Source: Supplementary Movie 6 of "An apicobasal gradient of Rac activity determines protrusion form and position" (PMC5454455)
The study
The authors image the epithelium of the notum (back of the thorax) in living Drosophila pupae, and use tools that sense or change the activity of the GTPase Rac to ask how it relates to the cells' actin-based protrusions.

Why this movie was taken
It is one of the photoactivation experiments. A clone of cells (MARCM, Pannier-Gal4) expresses mCherry-PA-RacQ61L, a constitutively active Rac1 blocked by a light-sensitive LOV domain until blue light releases it. The view is a small region of one expressing cell that is still within the epithelial sheet, with a prominent lamellipodium (sheet-like protrusion) at the start. Greyscale is the mCherry signal, which shows the cell's shape; it does not report Rac activity. Each frame is a projection of several confocal planes, with z-stacks every 50 s; 9 frames, no printed clock. A 458 nm laser was applied in repeated rounds between z-stacks, at a single plane at the level of the lamellipodium; the frames do not mark the rounds. Scale bar 10 µm.

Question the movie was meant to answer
Does light-activating Rac change the form, size or number of this cell's protrusions, and if so, how and when?

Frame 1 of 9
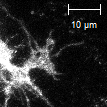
Epithelial cells of the pupal notum are joined to their neighbours near the apical surface, but lower down they send out dynamic actin-based protrusions, filopodia that can span several cell diameters as well as sheets (PMC3104346). Sheets and fingers are built differently: Rac normally acts through the SCAR/WAVE complex and Arp2/3 to make the branched actin that pushes out a lamellipodium, whereas filopodia contain bundled, largely unbranched filaments. Here the cell carries an active Rac1 whose effector-binding surface is covered by LOV; blue light uncovers it, and the LOV domain re-closes in darkness. A related LOV2 switch reverts over about 40 s (PMC7854602), close to the 50 s spacing here, so repeated rounds may give overlapping pulses rather than full returns to rest. This first stack presumably precedes the first round.

At the start, this cell already has both protrusion types. A thick arm leaves the mCherry-filled cell body and widens into a lamellipodium roughly 10 µm across, dimmer than the body, probably because it is thin, and pierced by small gaps. Filopodia extend from its edge: one curved and about 11 µm long, with a faint connection at its base, two short ones at a corner, and another tipping a small lobe. A longer filament, forked at its base and about 17 µm long, leaves the arm's other side, and thicker processes fan out from the arm's base. Endogenous Rac probably sustains this sheet, so added activity could enlarge it or, if Rac's level sets protrusion form, reshape it.

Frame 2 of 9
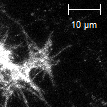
The sheet is remodelling its margin more than growing. Within about 50 s the long filopodium has shortened from roughly 11 to 8 µm and straightened, and its base now joins the sheet clearly, so it was probably part of this cell all along. Loss of its tip fits actin depolymerisation or rearward flow outpacing assembly. The corner that carried two short filopodia has drawn out into one tapering point, the lobe has narrowed into a spike, and a stubby projection has appeared between them. Beneath the sheet, a new straight filament about 4 µm long spans the gap to the neighbouring process, with a fainter one beside it; growth at about 5 µm per minute is plausible for a filopodium, though it could have swung into the imaged planes.

The central sheet persists at similar size. A shift toward thin, pointed protrusions may be starting, but one interval cannot separate a Rac response from ordinary turnover.

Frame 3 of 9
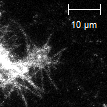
The cell's margin is now shifting more clearly from sheet to filopodia. The broad lobe at the sheet's far corner has drawn back, leaving a thin filament of about 4 µm, and the tapering point opposite has become a slender filopodium whose tip lies 1 to 2 µm farther out. Loss of the web around both suggests that branched actin is disassembling or flowing rearward while the bundles survive. Some of these filopodia were therefore probably ribs inside the sheet, now exposed, although the advancing tip means assembly contributes too.

Another thin filament now runs about 6 to 7 µm from the sheet's underside, probably the faint one seen earlier, extended. The long filopodium keeps shortening, to about 6 µm, so the cell is not lengthening all its filopodia together. Retraction also reaches beyond the lamellipodium: the long forked filament on the arm's other side loses its outer part, and a thick process from the arm's base pulls back by at least 4 µm, unless both have partly left the imaged planes. The central sheet remains, but more compact.

This weakens the idea that extra Rac simply enlarges the lamellipodium and suits a level-dependent change of form, though spontaneous turnover is still possible.

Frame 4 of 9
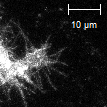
The cell now builds filopodia outward, rather than only uncovering them as its sheet shrinks. Where frame 3 had just stubby, frayed projections on the sheet's leading side, two slender filopodia now stand out, one about 6 to 7 µm from the sheet's edge and one about 5 µm. Their tips lie roughly 3 to 4 µm farther out, in space that was empty, so exposed ribs cannot explain them. That advance in 50 s, about 4 µm per minute, fits actin assembly at filopodial tips, probably by formins or Ena. Older filopodia mostly hold their length, so the cell is gaining number more than overall length.

The sheet has narrowed on this side, and streaks within it, including one along its margin, run toward filopodia. Branched actin is probably giving way to bundles, though sharper focus may accentuate the streaks. This strengthens the case for a level-dependent switch in form, but without an unilluminated comparison here, Rac's causal role remains inferred.

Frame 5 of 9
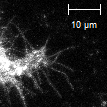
The cell is now lengthening its filopodia, so the switch in form has moved from adding fingers to extending existing ones. Four filopodia on the leading side and underside push their tips outward together, three by roughly 2 to 3 µm and one by over 4 µm. The two longest now measure about 11 µm. The fastest, about 5 µm per minute, bends sharply midway, perhaps deflected by a neighbouring cell or buckled as it grew. The short filopodium at the far corner does not advance; the sheet beside it has drawn back, leaving a tapered base.

The lamellipodium shrinks further into a compact arm with streaks along its length. In other cells, Arp2/3 and formins act antagonistically, with profilin as gatekeeper of actin assembly (PMC7882613), so the shrinking sheet may release actin that feeds the filopodia. Joint growth of four neighbours suggests a shared drive, as a rise in Rac activity would give. Persistence alone does not exclude ordinary turnover, because notum filopodia normally last about 500 s (PMC3104346), longer than the 200 s seen so far, and the frames do not tie growth to individual light rounds.

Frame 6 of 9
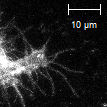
The cell now lengthens selected filopodia rather than all of them. On the leading side, two tips push outward by about 3 µm, making these filopodia roughly 12 and 13 µm long; the longer has relaxed its sharp bend into a smooth curve, so buckling is more likely than a fixed obstacle. At about 3.5 µm per minute, net tip assembly probably still outpaces rearward flow. Their neighbours behave differently: the uppermost leading-side filopodium pulls back by about 1 µm and its forked base is now dominated by the lower root, while one on the underside swings sideways and curves without clearly advancing. Each filopodium therefore seems to have its own balance of growth and loss.

Below the arm, a broad process has thinned to fine filaments, continuing the loss of sheet-like web. The arm itself barely shrinks further, and its streaks have faded into a grainy texture; because mCherry does not label actin, I would weigh those streaks less as evidence for bundles.

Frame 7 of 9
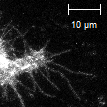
The cell keeps extending only some of its filopodia, and growth has passed to different ones. The middle leading-side filopodium pushes its tip out nearly 4 µm, at over 4 µm per minute, to about 15 µm, while the one below it, which had been advancing by about 3 µm per interval, gains only about 1 µm. On the underside, one filopodium reaches about 3 µm farther and bends near its end; its neighbour now lies straight and farther outward, probably by swinging, though their closeness makes that identity uncertain.

The uppermost leading-side filopodium retracts again, by over 1 µm, and loses its curve, perhaps drawn taut as rearward flow exceeds tip assembly. Such differences under shared illumination suggest that Rac activity shifts the overall form, while assembly factors at each tip set the individual outcome.

The arm's outline contracts slightly, but its far end stays as bright as before, so there is no sign that the remaining sheet is thinning. A compact remnant persists, and conversion is incomplete.

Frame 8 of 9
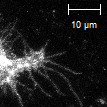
The cell's filopodia have become a turning-over population, with growth and shrinkage exchanged between neighbours. The middle leading-side filopodium, the fastest grower last interval, loses 3 to 4 µm, leaving about 12 µm. Its kink stays nearly in place while the part beyond it shortens, so disassembly from the tip seems likelier than the whole shaft being hauled inward, unless the tip left the imaged planes. The filopodium below it speeds up again, gaining at least 2 µm to reach about 18 µm, with its tip at the edge of the imaged field, and the straight underside one advances by a similar amount. Its neighbour and the uppermost leading-side filopodium each retract by over 1 µm.

The number of filopodia around the arm barely changes, and no broad sheet returns, so the filopodial form persists while individual members turn over. The arm itself draws in a little further. Gains and losses now nearly cancel, leaving the combined length of the five main filopodia at about 59 µm, so net elongation has levelled off over this interval; whether Rac signalling is also levelling off cannot be read from mCherry.

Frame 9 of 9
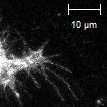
The cell's filopodia have tipped from balanced turnover into net shortening, although the filopodial form persists. Four of the long filopodia on the leading side and underside pull back, the uppermost and lowest leading-side ones by about 2 µm and the middle one by about 3 µm. The middle one now ends near its former kink, which supports disassembly from the tip. The fastest loss, over 4 µm in 50 s, is on the underside, where the shaft also becomes patchy, so part of it may have left the imaged planes. Only its neighbour still advances, by 1 to 2 µm.

Tip assembly has probably slowed below disassembly and rearward flow; waning Rac signalling or limited actin are possible causes, but mCherry distinguishes neither. No broad sheet returns on the arm, so shorter filopodia do not mean reversion to a lamellipodium. Over about 7 minutes, this cell exchanged much of its sheet for more and longer filopodia, consistent with Rac level setting protrusion form, though one cell without a dark control cannot prove it.

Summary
Notum epithelial cells extend basolateral sheets and filopodia. Rac normally drives sheets through SCAR/WAVE and Arp2/3, whereas filopodia rely on bundled actin; here, blue light uncovers active Rac1.

At 0 s this cell bears a gap-pierced lamellipodium about 10 µm across and about four filopodia around its outer edge, the longest about 11 µm, plus a forked filament of about 17 µm on the arm's other side. By 50–100 s the sheet's lobe and corner draw back into thin points, probably exposing ribs, while some tips advance; the longest edge filopodium, the forked filament and a thick process from the arm's base shorten. At 150 s two slender filopodia push into empty space. From 200 to 300 s filopodia extend at about 3–5 µm per minute while the sheet becomes a compact arm. At 350 s neighbours exchange growth and shrinkage, and the longest reaches about 18 µm at the edge of the field; by 400 s most long filopodia shorten, but about six remain and no broad sheet returns. Overall the sheet's area roughly halves, more than the dimming of mCherry explains. Branched actin has probably given way to bundled filaments, although mCherry reports shape, not actin or Rac activity.

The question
Partly. During the illumination series this cell's protrusions change in form, number and size: much of the lamellipodium gives way to more filopodia, many of them longer. Frames 1, 3 and 5 show the sheet contracting, frame 4 shows outward growth into empty space, and frames 5–7 show the main elongation. Frames 8 and 9 show turnover and shortening without a return to a sheet. The margin is already changing by 50 s, clearly by 100 s, and no enlargement of the sheet is seen first.

This fits Rac level setting protrusion form better than extra Rac simply enlarging the sheet. Sister movies support a dependence on starting state: an illuminated delaminated cell with few protrusions grows sheets (Movie 4), while one with a prominent lamellipodium briefly enlarges it, then converts it to long filopodia (Movie 5). However, a wild-type notum cell filmed without photoactivation (Movie 3) also draws a basal sheet into a narrow neck tipped with filopodia within about 3 min, and notum filopodia normally last about 500 s (PMC3104346), longer than this movie. With one cell, at most one stack before light, no light-insensitive control and unmarked rounds, neither causation nor response delay is established.

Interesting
First, filopodial elongation is transient: the combined length of five main filopodia rises from about 47 to 59 µm between 200 and 300 s, holds at 350 s, then falls to about 48 µm while the arm stays narrow. Form and length may be controlled separately, Rac signalling or actin supply may wane, or filopodia may be ending a normal lifetime. I am moderately confident in the shortening, less in its cause. Imaging a Rac biosensor and an actin marker during continued and stopped illumination would test this.

Second, neighbouring filopodia grow and shrink at the same time (frames 6–8), suggesting local control at tips or competition for actin. The observation is fairly secure; the mechanism is a guess. Tagged Ena and formin, with local knockdown or added profilin, could separate these.

Third, the long forked filament on the arm's other side and the thick process at its base withdraw mainly by frames 3–4, before the leading-side filopodia elongate. The response may depend on location or neighbour contact, or retraction may free material for later growth. Confidence is low, because both may have left the imaged planes; deeper stacks, labelled neighbours and localized activation would help.

